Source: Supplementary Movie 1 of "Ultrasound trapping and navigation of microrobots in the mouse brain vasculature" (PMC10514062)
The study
The authors inject gas-filled, lipid-shelled fluorescent microbubbles (about 1.1–1.4 µm) into the tail vein of C57BL/6J mice, apply ultrasound from small piezoelectric transducers glued to the skull, and image brain surface vessels through a cranial window by two-photon microscopy under isoflurane anaesthesia. They test whether ultrasound can control microbubbles inside living vessels.

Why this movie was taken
It records microbubbles in flowing blood during ultrasound at 490 kHz and 35 V peak-to-peak. Two separate recordings are shown side by side, each from brain venules, with arrows marking blood flow. The microbubbles carry a red dye (emission 565 nm); FITC-dextran was also injected. The movie's colour scale is not explained. Captured at 0.74 frames per second, played at 10. Each panel has its own clock, apparently min:s. Scale bars: 50 µm left, 20 µm right. The opening is a title card. When the ultrasound was switched on relative to the clocks is not stated.

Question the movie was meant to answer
What do circulating microbubbles do in brain vessels during ultrasound, and where in the vessel?

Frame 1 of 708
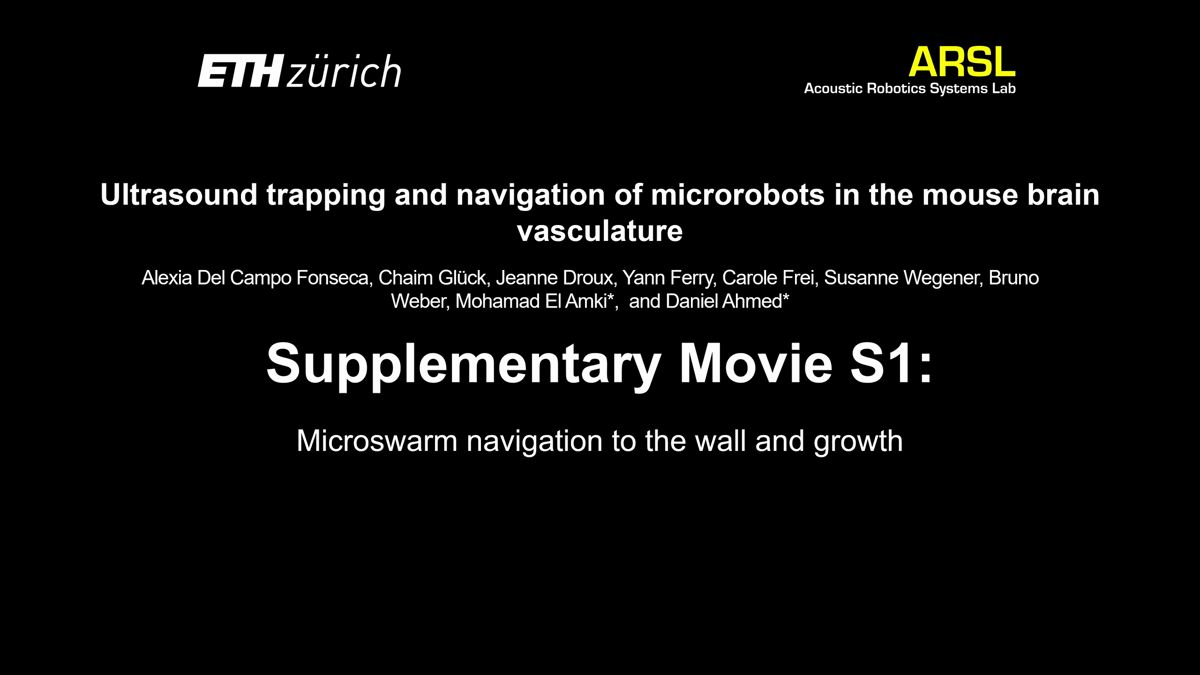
The system is a set of venules on the surface of a living mouse brain, carrying blood from the cortical capillaries toward larger veins. Their thin walls are lined by endothelium, and blood flows fastest along the axis and slowest beside that lining. Red cells tend to crowd the centre and leave a plasma-rich layer at the wall, where particles of microbubble size can be displaced. FITC-dextran should stay in the plasma while the endothelial barrier is intact, outlining the lumen.

Without ultrasound, free microbubbles should travel with the blood. Their gas cores are compressible, so a sound field makes them pulsate. Radiation force can then push them across the stream, and pulsating neighbours can attract one another, while drag from the blood carries them downstream. The experiment asks whether the acoustic forces can win, and where. At 0.74 frames per second, a freely flowing bubble would probably cross the field between frames, so a signal that persists in one place would suggest retention.

This frame is only a title card, so it shows no vessel, blood or bubble, and no baseline. Its wording, "navigation to the wall and growth", is the authors' claim, still to be tested against the recordings.

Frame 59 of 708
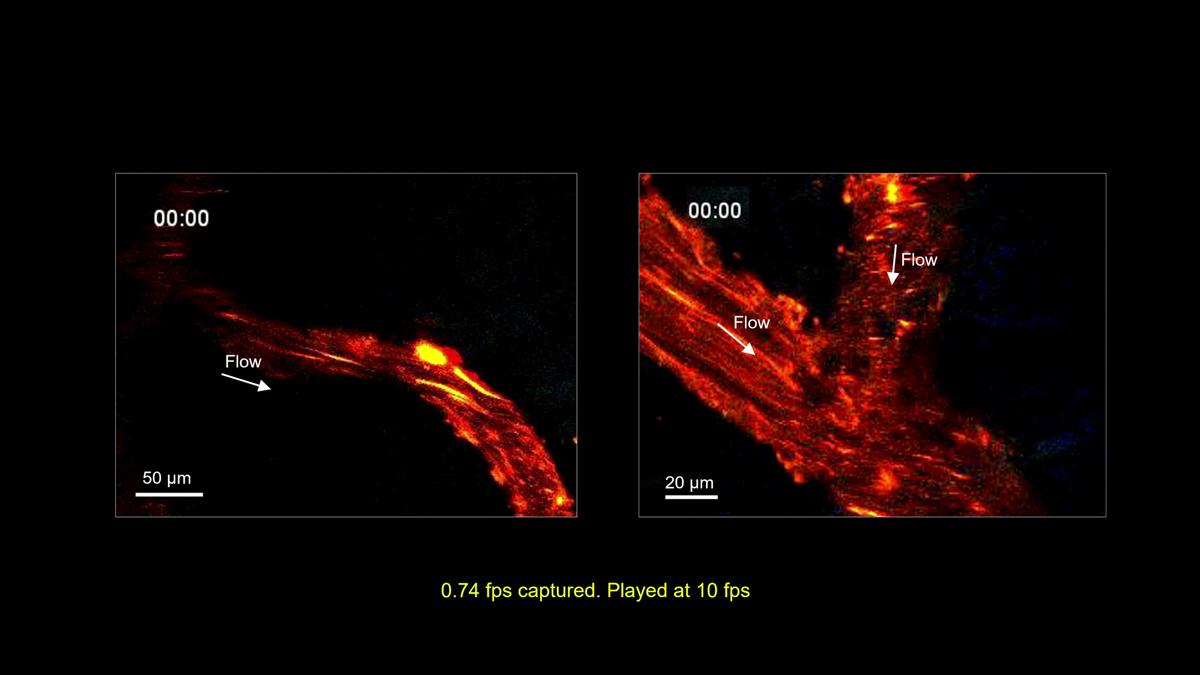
Blood is flowing through both vessel segments, and in the single venule one compact mass of strong signal already sits against the wall. Long streaks follow the axis of that venule and of the wider tributary in the other recording, as expected from laminar flow carrying bubbles and red cells. In the second tributary, short dashes lie across the flow, probably because particles pass so fast that the scan catches each on only a line or two. The two streams meet at a confluence, where the streaks lose their alignment as the flows merge.

The wall mass lies on the outer side of the bend and is roughly 25 µm long, far larger than one microbubble, so it could be a cluster held there. Because it is present at clock zero and the ultrasound onset is unknown, its formation is not shown. An earlier lodged aggregate or labelled cells remain possible. The confluence shows no comparably large mass yet.

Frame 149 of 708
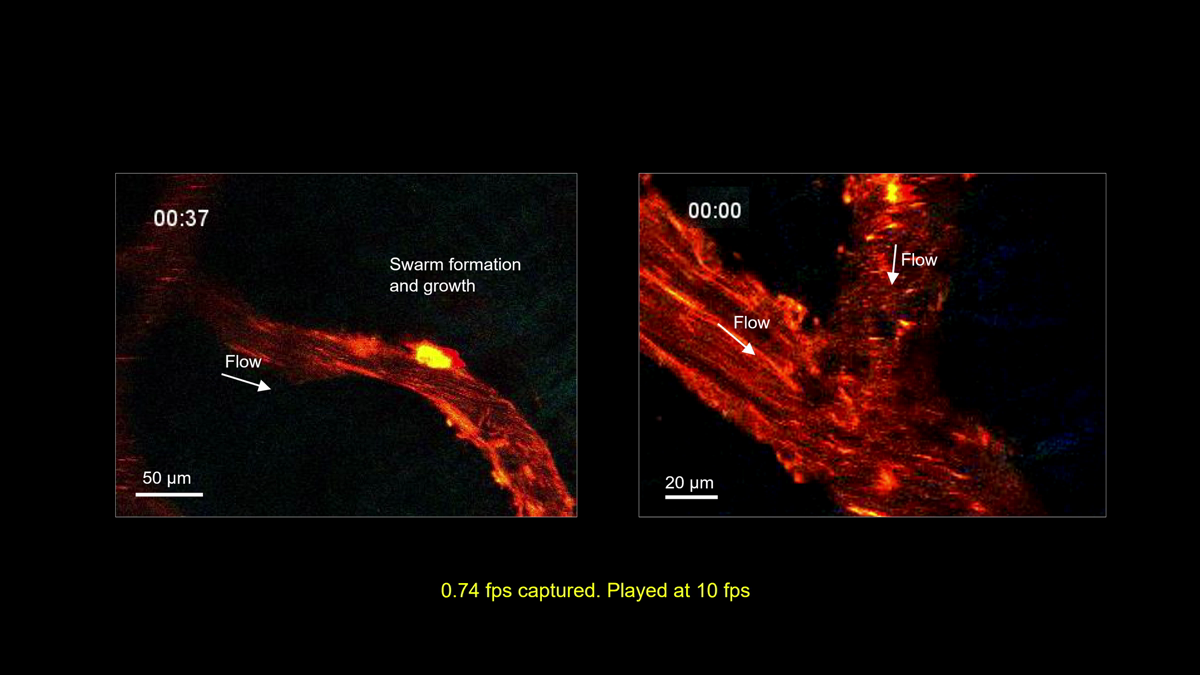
The mass in the single venule is firmly retained and slowly fills. Over 37 s it stays at the same place on the outer wall of the bend while blood keeps streaming past, as shown by streaks in the lumen that change from moment to moment. The two strong streaks beside it at clock zero are gone by the next view, so they were probably passing bubbles or bubble groups carried off by drag.

If the mass is a bubble cluster, attraction between pulsating bubbles and radiation force toward the wall could hold it, helped by slow flow beside the endothelium. Adhesion would look the same. The "formation and growth" label is partly borne out: the mass was there at the start, but it lengthens from about 24 to 28 µm and covers roughly a quarter more area. A diffuse patch about 50 µm upstream on the same wall, also present at clock zero, strengthens relative to the blood around it. A slow focus shift could add to both. Small knobs on the inner wall also persist, possibly adherent leukocytes, so staying put alone does not prove acoustic trapping.

The feeding vessel upstream looks clearer, but the background brightened too, so this need not mean more flow. The confluence recording is paused at zero.

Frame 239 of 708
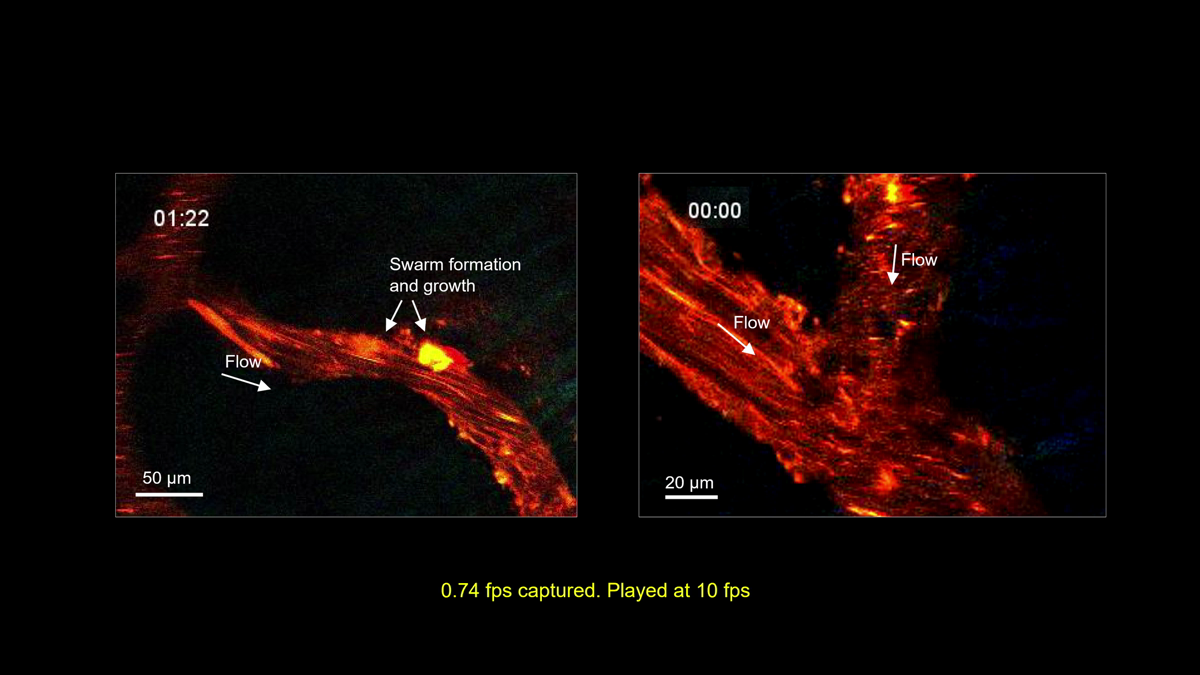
The venule wall beside the retained mass has probably begun to leak. From about 0:39, signal appears outside the lumen, just upstream of the mass and along the outer side of the bend downstream of it, and rises within about 8 s. It then starts to fade nearest the wall, while tissue 35–50 µm away keeps gaining past 1:10. This delayed outward spread fits dye-bearing plasma or bubble material escaping through the endothelium. Tissue inside the bend and the fibre-like background stay unchanged, so a depth shift fits less well, although a filling side branch could explain the compact patch. In other two-photon work, ultrasound with microbubbles made some brain venules leak, mostly quickly (PMC7778596); the cause here is not shown.

The mass resists the blood stream for another 45 s, becoming rounder but little larger. Long, strong streaks, probably bubbles or bubble trains, enter from upstream and curve past it, most clearly at 1:15, so a supply continues while most of the stream passes by. No bubble is seen joining.

The diffuse upstream patch, now marked as a second swarm, gains steadily without becoming compact. It could be a loose cluster or slow-moving blood near the wall. The confluence recording remains paused.

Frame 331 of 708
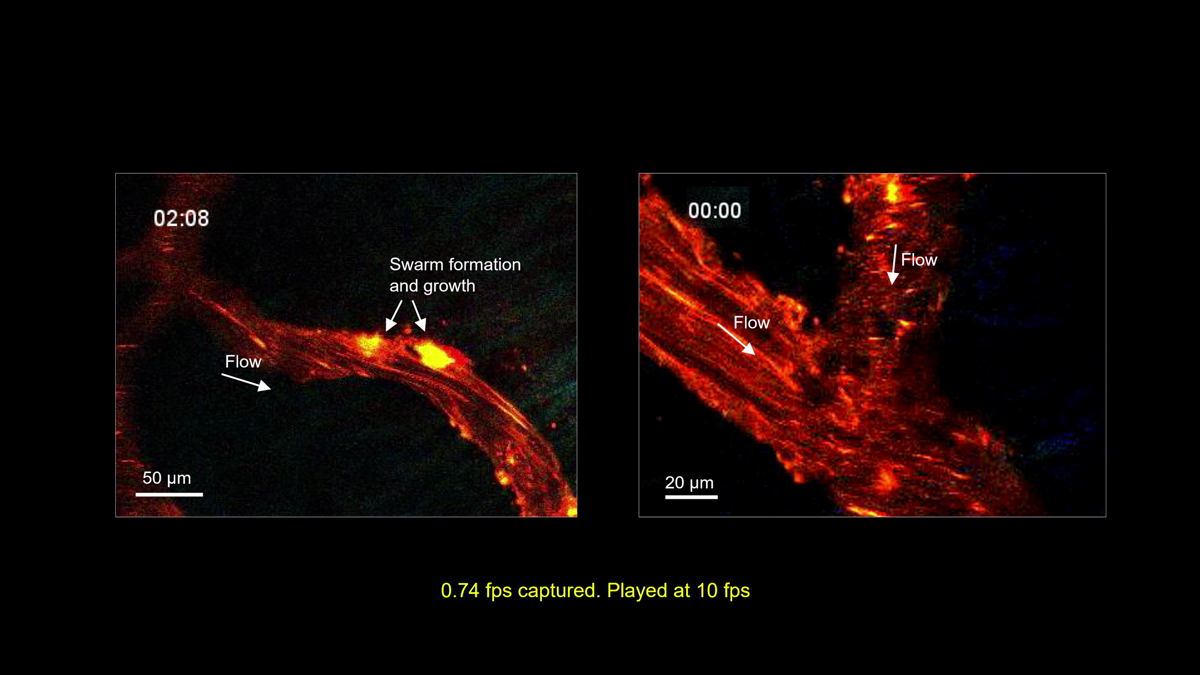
The venule now appears to be accumulating bubbles at a second site on its outer wall, the clearest support so far for swarm formation. Between 1:22 and 2:08 the diffuse upstream patch gradually condenses into a strong, compact core of about 100 µm² without moving downstream, which makes slow-moving blood less likely. Pulsating bubbles probably draw together there and capture passing neighbours, although adhesion, or a focus shift, could contribute.

The two masses sit about 50 µm apart, whereas sound at 490 kHz has a wavelength of roughly 3 mm in tissue. Their spacing therefore probably reflects local capture rather than separate nodes of a standing wave.

The older mass fills in more than it spreads. Streaks trail from its downstream edge at 1:45 and 2:01, so bubbles may be joining, slipping past or being sheared off. The signal outside the lumen fades and no new burst appears, as expected if the leak was brief and its material is dispersing. The confluence remains paused.

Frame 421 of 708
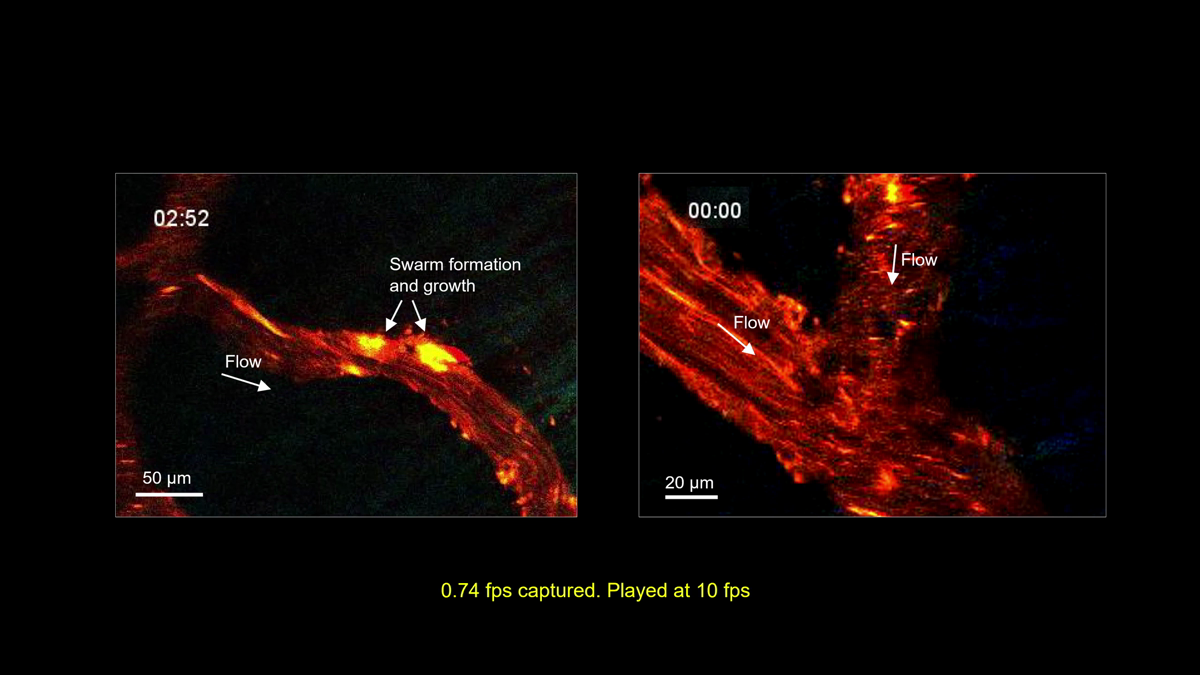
The two wall clusters hold their positions for another 44 s and grow more slowly, suggesting that capture and loss are nearing balance, or that few bubbles come close enough to join. The upstream cluster's compact core still gains roughly a quarter in area, while the older one's outline expands only slightly.

Compact bodies roughly 10 µm across also appear along the inner wall, one at 2:44 and another about 50 µm farther downstream at 2:52. The views between show no body creeping steadily from one place to the other, so they were probably separate objects. The later site already held a short streak at 2:51, so something may linger there for a second or two. Bubble groups passing through the slow layer near the endothelium would fit; a labelled leukocyte rolling along the venule wall would look similar. If they are bubbles, wall contact is not confined to the outer bend.

A long streak entering upstream at 2:52 suggests that bubble supply continues. The signal outside the venule keeps fading. The confluence remains paused.

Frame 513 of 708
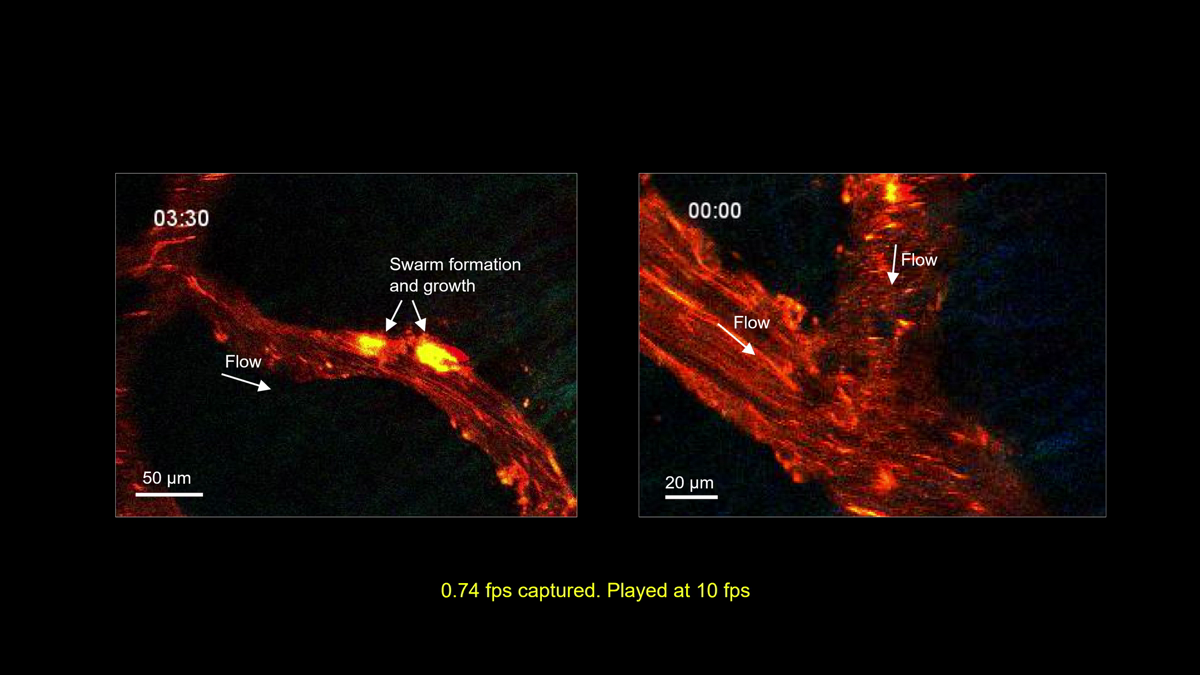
The two clusters remain anchored to the outer wall through 3:30, with streaked blood still sliding past, so whatever holds them continues to withstand drag. The older cluster ends somewhat fuller and smoother-edged, which suggests bubbles packing into its gaps more than the cluster spreading. The upstream one gains about a fifth in area, so capture there still slightly exceeds loss.

Small bright bodies appear beside the outer wall about 30–35 µm upstream of the second cluster at 3:01 and 3:22, and each is gone by the next view. They are probably bubble groups on a path that could feed the cluster, but no merger is seen.

The inner wall still carries a compact body close to the earlier site at 2:54, and again at 2:58, but none by 2:59. Bubble groups may pause there repeatedly, yet none is held. The signal outside the venule continues to fade slowly, with no second burst of leakage.

This recording then stops at 3:30, so the clusters' later fate is unseen. The confluence is still at zero; its changed brightness is not a biological response.

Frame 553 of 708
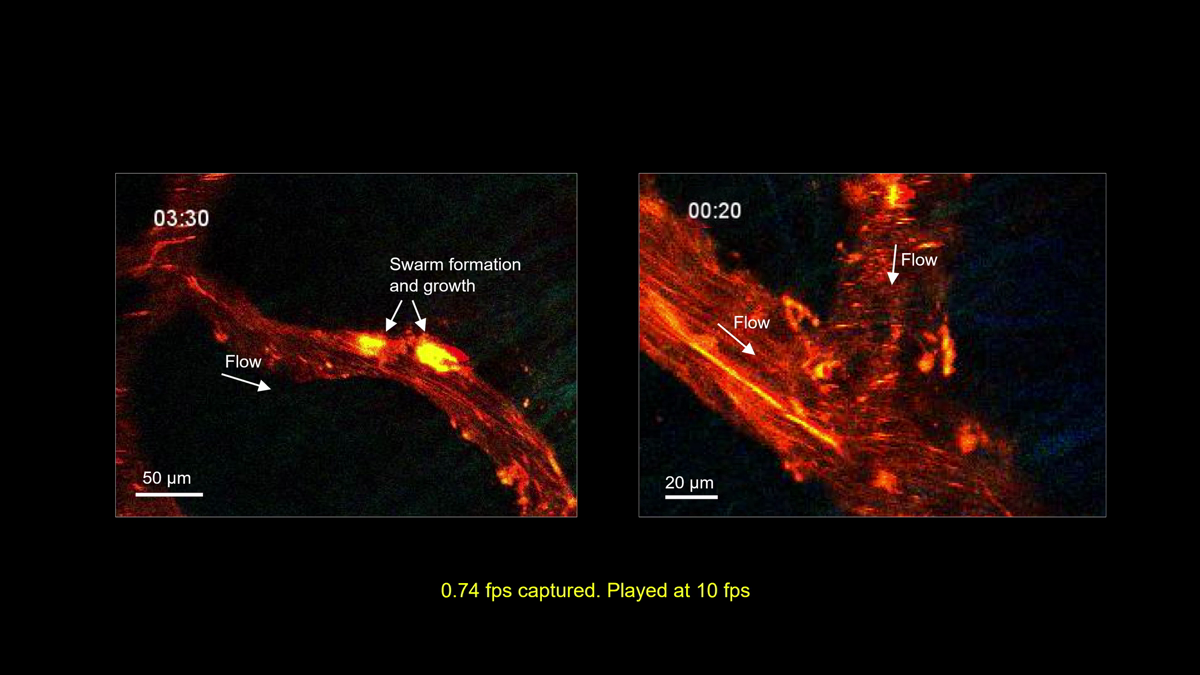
Bubbles have probably begun gathering at the wall of the confluence, now that this recording is running. Through 0:14 the outer wall of the narrower tributary shows only faint, changing specks. At 0:16 a thin strand appears along the endothelium, and by 0:20 it has stayed in place, reached nearly 20 µm and more than doubled in area. This stepwise thickening fits bubbles joining in small groups better than one clump arriving. Radiation force could push pulsating bubbles out of the fast stream into slow flow, where mutual attraction packs them together.

A rounder body about 6 µm across lies beside the strand at 0:20, and other patches appear near the tip of tissue between the tributaries and downstream along the same outer wall. Whether these are retained is not yet shown.

Long, strong streaks in the wide tributary differ at each view, so most bubbles there are probably still swept along. The ring-like outline near the tip and the spot in the merged vessel were present from the start, so they are more likely adherent cells or older deposits.

Labelled leukocytes or a small focus shift could also explain the strand, although fixed landmarks stay put.

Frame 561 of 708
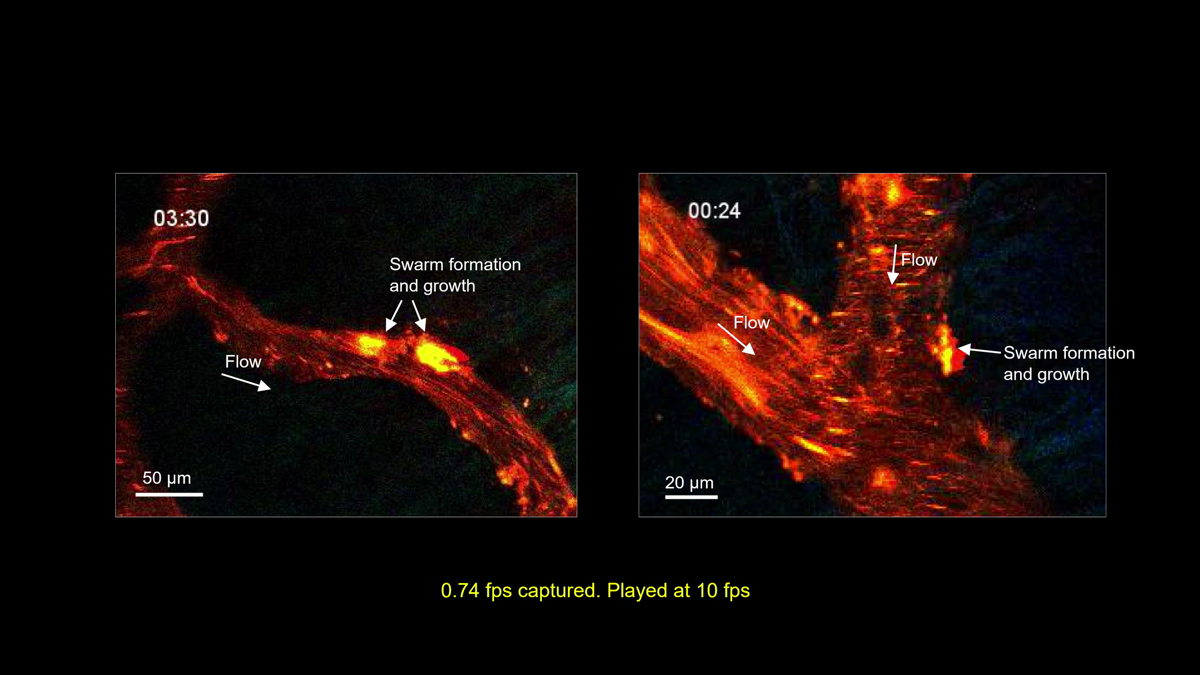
The venule wall at the confluence now retains one body while its neighbours come and go, which fits a bubble cluster resisting drag and gaining material. The elongated body on the outer wall of the narrower tributary stays in place from 0:20 to 0:24, still nearly 20 µm long, while it widens at each view and comes close to doubling in area. The round body beside it is gone by the next view, just as the wall body thickens. Mutual attraction between pulsating bubbles may have drawn the two together, but at about 1.35 s per view no merger is seen, and the flow could instead have carried it off. Because widening then continues, the round body cannot be the only source.

The patches near the tissue tip and downstream also vanish or fade by 0:21, so they were probably passing groups rather than further sites of capture. Streaks in the wide tributary keep changing, so most bubbles there still travel with the blood.

Part of the widening is a fringe on the tissue side, which also flanks other very strong spots and may be detector saturation, so it is not evidence of leakage. About eight seconds of retention cannot yet exclude an adherent cell.

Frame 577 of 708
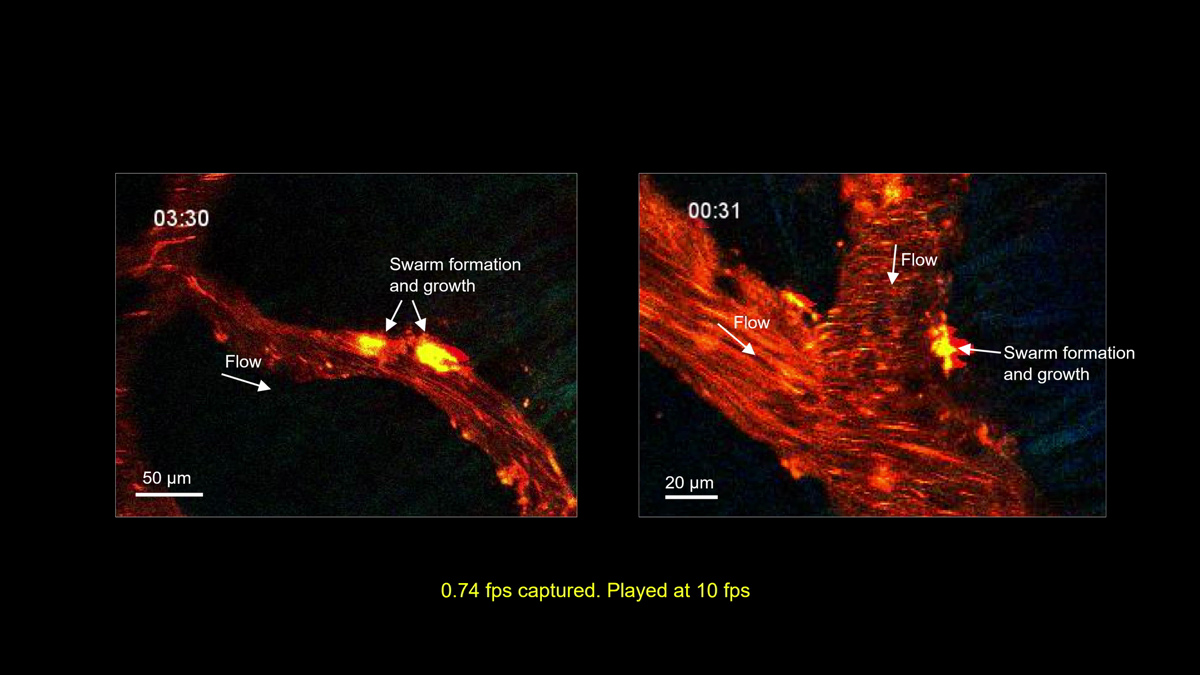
The cluster on the confluence wall keeps its hold against the blood stream and is probably still taking on bubbles. From 0:24 to 0:31 it stays at the same spot on the outer endothelium, now about 15 s after it appeared. It lengthens little, but its densest part roughly doubles in area and its upstream shoulder thickens toward the lumen. That fits capture from the slow layer beside the wall: small specks lie along the endothelium just upstream at 0:31, though none is seen joining. Adhesion could hold the cluster equally well. The blood near this wall also brightens slightly, so a slow focus shift could add to the apparent growth.

The wide tributary carries several very strong streaks between 0:24 and 0:29, probably bubble groups, and none is held. Nearness to the wall, as well as supply, may therefore decide capture. Those streaks show a fringe on the same side as the cluster's, which strengthens the case for a detector effect rather than leakage.

The ring-like body at the tissue tip has gained signal gradually since about 0:20, so material is probably being retained there too.

